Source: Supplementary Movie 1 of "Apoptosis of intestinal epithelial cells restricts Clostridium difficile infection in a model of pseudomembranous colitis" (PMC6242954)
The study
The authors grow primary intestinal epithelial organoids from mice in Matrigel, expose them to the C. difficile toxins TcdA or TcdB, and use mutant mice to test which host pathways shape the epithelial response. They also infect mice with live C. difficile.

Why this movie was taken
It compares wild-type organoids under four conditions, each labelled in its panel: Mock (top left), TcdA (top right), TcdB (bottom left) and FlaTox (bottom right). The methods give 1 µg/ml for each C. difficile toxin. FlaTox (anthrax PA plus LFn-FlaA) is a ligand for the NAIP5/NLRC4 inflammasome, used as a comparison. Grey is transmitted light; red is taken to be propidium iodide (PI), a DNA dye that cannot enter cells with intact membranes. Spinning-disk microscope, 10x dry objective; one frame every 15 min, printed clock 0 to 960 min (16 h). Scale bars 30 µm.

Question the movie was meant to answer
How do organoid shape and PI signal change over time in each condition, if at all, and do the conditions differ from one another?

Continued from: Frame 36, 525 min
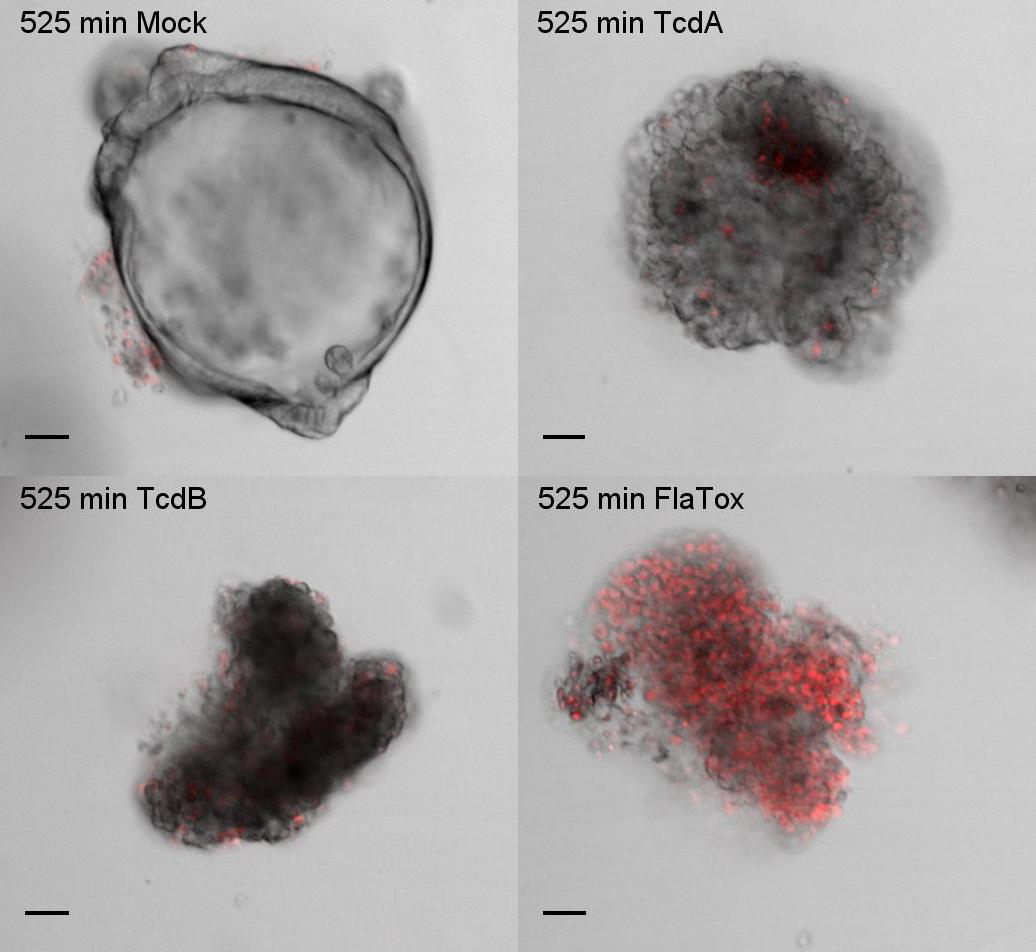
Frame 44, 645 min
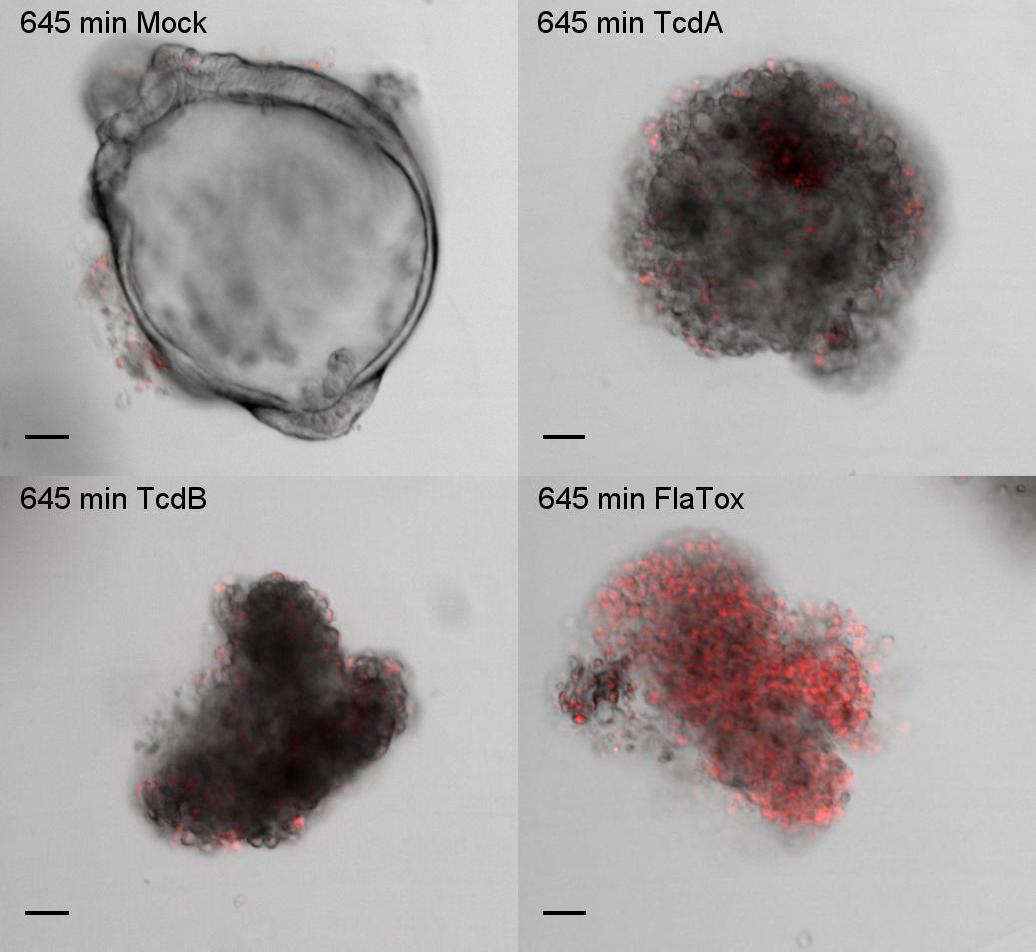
The TcdA epithelium moves from lost cohesion to scattered cell death, now mainly in the outer wall. From about 570 min, PI-positive cells appear one after another around its basal rim and near the bud, while most rounded rim cells still exclude dye. Such gradual, asynchronous death fits cells failing individually after losing adhesion, or varying in toxin uptake, better than a synchronous lytic response. TcdB keeps pace: PI roughly doubles in both bodies, and in TcdB it marks more of the rounded cells or blebs that stand out along the lobes, although its shape changes little.

In FlaTox, PI is near its plateau and the far bud's remains only loosen, consistent with lysis being largely complete.

The mock epithelium keeps its barrier while shedding: more rounded, PI-negative cells gather near the lower pole, yet the wall stays continuous and the lumen widens very slightly. The upper-left wall folds further, its outpocketing narrowing at the base, so the living epithelium is still remodelling. A small rounded structure on its outer surface, probably a neighbouring cyst, crumples into a rough clump between 600 and 630 min without obvious PI, so local breakdown also occurs without toxin.

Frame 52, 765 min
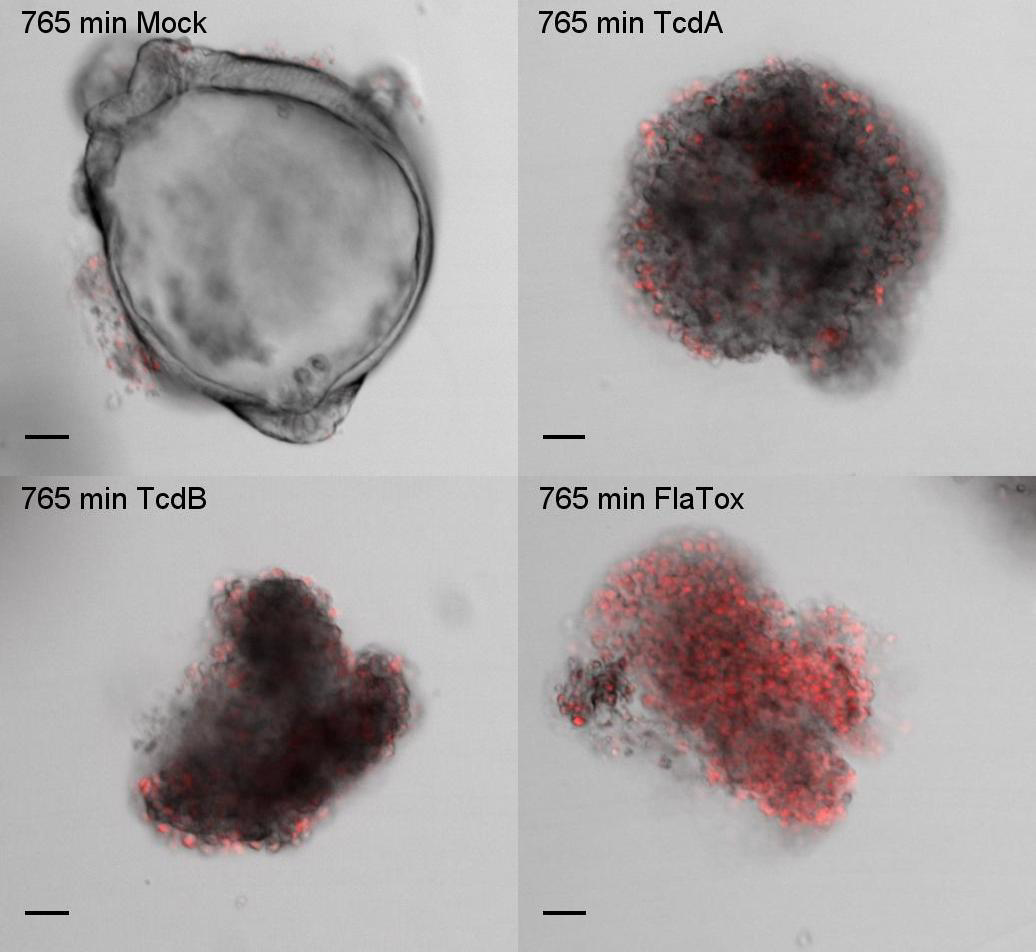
The two C. difficile toxins now run the same slow course: cells that loosened hours ago lose membrane integrity one by one around the outer rim. PI again roughly doubles in both. In TcdB, PI-positive cells become clearly more numerous along all three lobes, especially the lower edge. In TcdA they form an interrupted ring, with many PI-negative cells still between them. Neither body shrinks; both enlarge by a few percent, so death is proceeding after shape was lost. Rim cells may die first because they meet toxin most directly or have lost their Matrigel anchorage, but the opaque cores could hide PI, so death inside may be underestimated.

PI in TcdA's old luminal mass loses its brightest points as the body darkens, but its overall signal does not fall; the dye looks more diffuse, probably because denser tissue scatters it. FlaTox adds little PI and the brightest nuclei of its far bud dim slightly, as expected once few intact cells remain to lyse.

The mock epithelium stays continuous and distended, with its shed luminal cells still excluding PI, and its upper-left fold becomes a distinct, narrow-necked outpocketing. The crumpled cyst beside it begins to gain PI, so cells can die here without toxin, but 12 hours of culture and imaging alone do not disintegrate the main epithelium.

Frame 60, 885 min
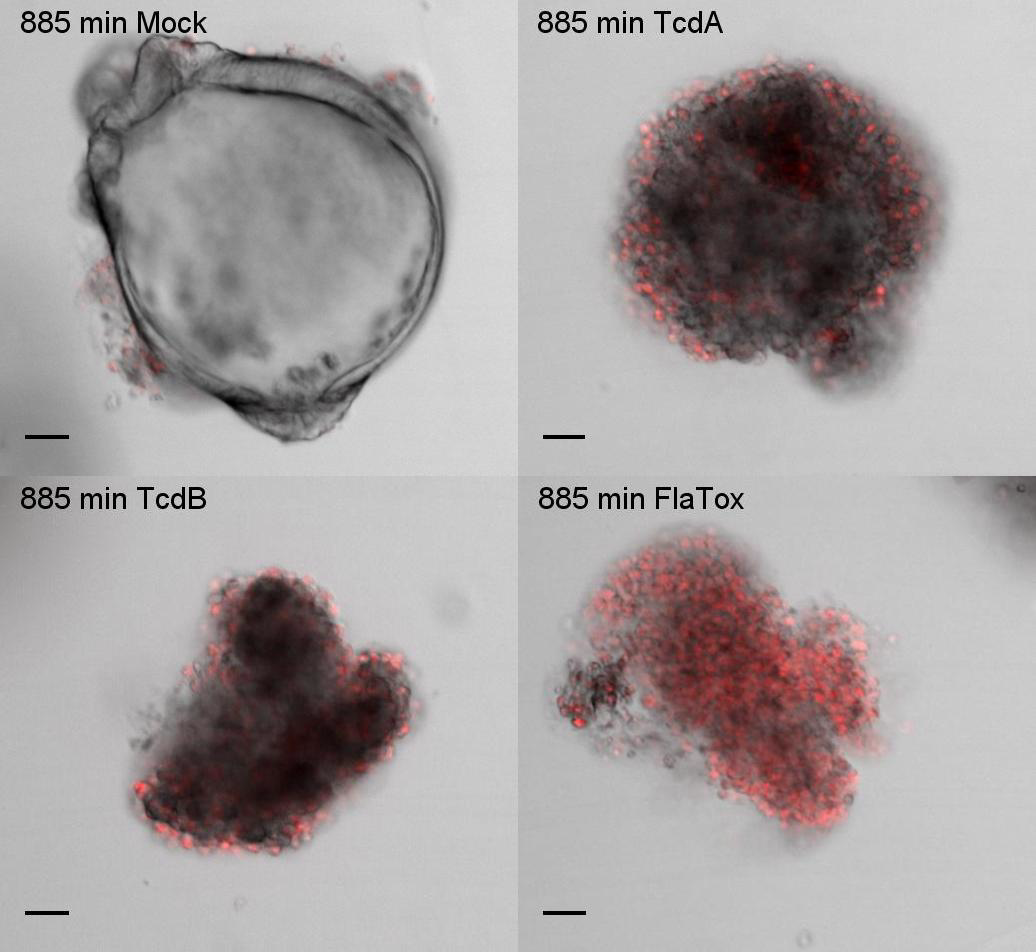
The TcdA and TcdB epithelia continue their slow, cell-by-cell loss of membrane integrity without any late burst of lysis. In TcdB, PI-positive cells become more frequent around the upper and right-hand lobes, making a more continuous rim, and total PI rises by nearly half. TcdA gains more, by about 60%, as positive cells fill gaps in its outer ring and deepen it along both flanks, though many rounded cells still exclude dye. Neither body changes size appreciably, so cells die within tissue that lost its organisation hours earlier. This gradual course still fits failure of individual cells after adhesion is lost, but PI cannot distinguish apoptosis with late membrane rupture from direct necrosis; both kinds of death are reported for these toxins (PMC4690124).

FlaTox remains on its PI plateau, its dead cells largely staying in place.

The mock epithelium keeps its volume and keeps shedding. Its lumen changes by no more than a percent or two while the wall stays continuous, thin on its right flank and tall along the upper, folded side. The shed group near the lower pole grows to a short row, and dark cells become more distinct along the adjacent luminal face, all PI-negative. The barrier therefore holds fluid despite ongoing cell loss, unlike in the toxin-treated organoids. The crumpled cyst on its outer surface, by contrast, becomes clearly PI-positive.

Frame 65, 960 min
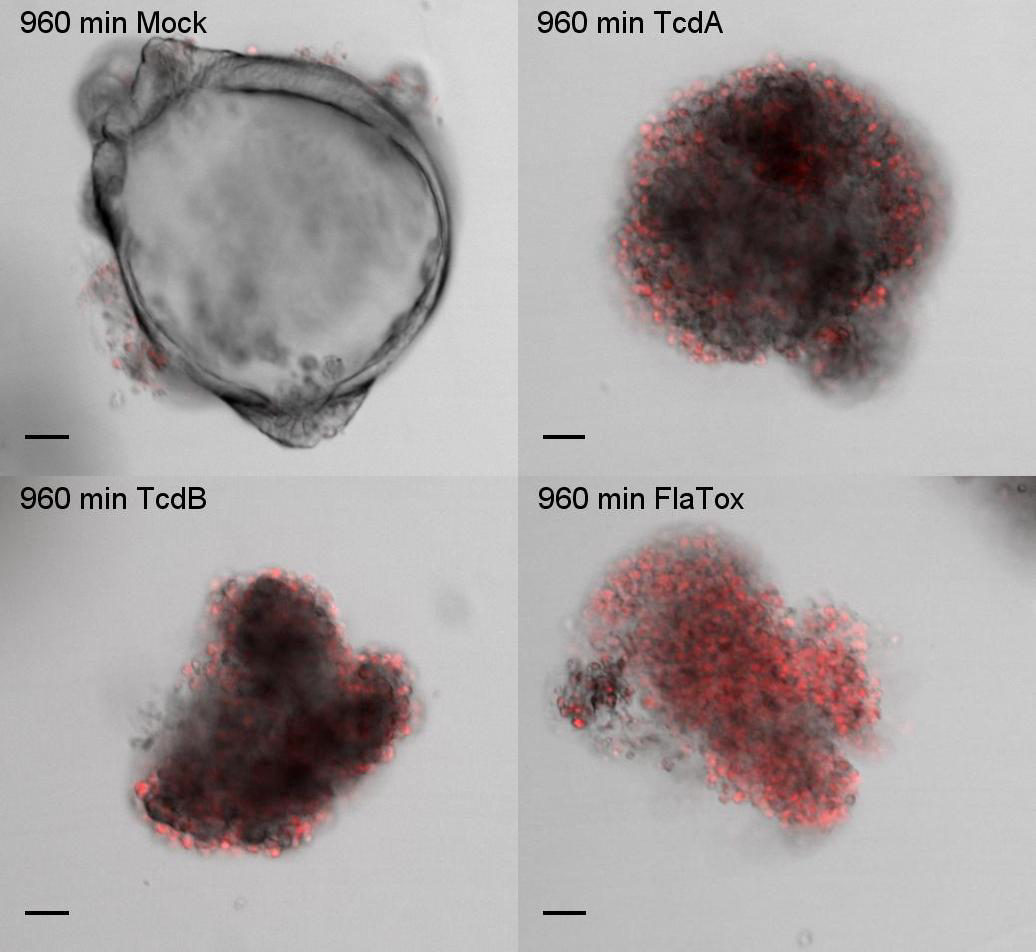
The mock epithelium is the only one still visibly working as a barrier at 16 h. Its lumen holds steady, and its wall stays continuous and almost free of PI, so it probably still balances secretion against leakage. The shed cells near the lower pole regroup into a cluster, and one becomes larger and more granular from about 930 min, perhaps by swelling, yet all still exclude PI. The adjoining crypt-like bud keeps visible tall-cell outlines, and the folded upper-left wall keeps its outpocketing.

The TcdA and TcdB epithelia are still dying: in the last 75 min total PI rises by more than a quarter in TcdA and by about a sixth in TcdB, mostly in their rims, while many neighbours still exclude dye. FlaTox stays on its PI plateau, so this rise is not a general brightening of the stain.

Across the movie, FlaTox therefore produces early, extensive lysis, consistent with pyroptosis, whereas both C. difficile toxins are followed by loss of organisation first and gradual death later, still unfinished at 16 h. TcdB's early collapse and TcdA's enlargement may partly reflect their different starting shapes, since each condition shows one organoid, and PI cannot identify the death pathway.

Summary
Each organoid is a sealed epithelium whose junctions and actomyosin hold fluid in its lumen. FlaTox acted fastest: its lumen swelled by 15–30 min, the wall tore at 30–45 min, and PI-positive cells massed outside by 135 min. PI reached half its final level by 180 min and about 90% by 480–525 min, then levelled off, consistent with inflammasome-driven pyroptosis. The TcdB epithelium dipped and refilled early, then lost its lumen at 150–180 min with little PI, never refilled and frayed into loose cells. The TcdA epithelium stayed cohesive until about 360 min while slowly enlarging, then lost its luminal border; scattered bud and wall cells took up PI from about 450–480 min. In both, PI roughly doubled every two hours from about 400 to 765 min, mostly at the rim, and was still rising at 960 min. In other work these toxins glucosylate Rho GTPases, disrupting actin and junctions (PMC4690124), which could explain disorganisation before lysis, but none of these is seen here. The mock epithelium vented some fluid at 270–285 min, shed cells into its lumen, folded part of its wall into outpocketings, and kept a continuous, almost PI-free wall to 960 min.

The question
Shape and PI change differently in the four conditions. Mock changes volume and folds but keeps its wall, with PI mainly in outside debris and a crumpled neighbouring cyst. FlaTox ruptures early and becomes extensively PI-positive (135, 405 min). TcdB collapses with sparse PI (180, 405 min), and TcdA loses its lumen and outline later (405, 645 min); both then gain PI gradually and at similar rates, mostly at the rim (645, 960 min). The movie clearly answers this for these four organoids, but only partly for the treatments in general. It shows one organoid per condition, with different starting shapes, though the authors describe it as representative of three experiments. The TcdA–TcdB timing difference is therefore weak, and PI cannot identify the death pathway.

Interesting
First, under TcdA and TcdB, PI-positive cells accumulate hours after disorganisation begins and mainly at the rim. Loss of anchorage may kill cells secondarily, or outer cells may receive more toxin. The delay is clear; the rim bias is uncertain because opaque cores may hide PI. Imaging a caspase-3/7 reporter with PI, with and without caspase inhibition, plus cleared sections, would help.

Second, the TcdA body ends about a quarter wider, with some 40–50% more projected area than at 0 min, although its lumen fills in, and the collapsed TcdB body also regains about a quarter in area without reopening a lumen. TcdA's growth begins before its wall loses organisation. Loosened cells may spread outward or swell, or the bodies may flatten. I am confident of the enlargement, not its cause. Three-dimensional imaging with membrane-labelled cells could measure cell and organoid volume.

Third, FlaTox swells its lumen before bursting, so fluid secretion may help tear the wall. The sequence is clear, but mock also swells, so causation is uncertain. Blocking chloride secretion, with NLRC4-deficient organoids as controls, would test it.

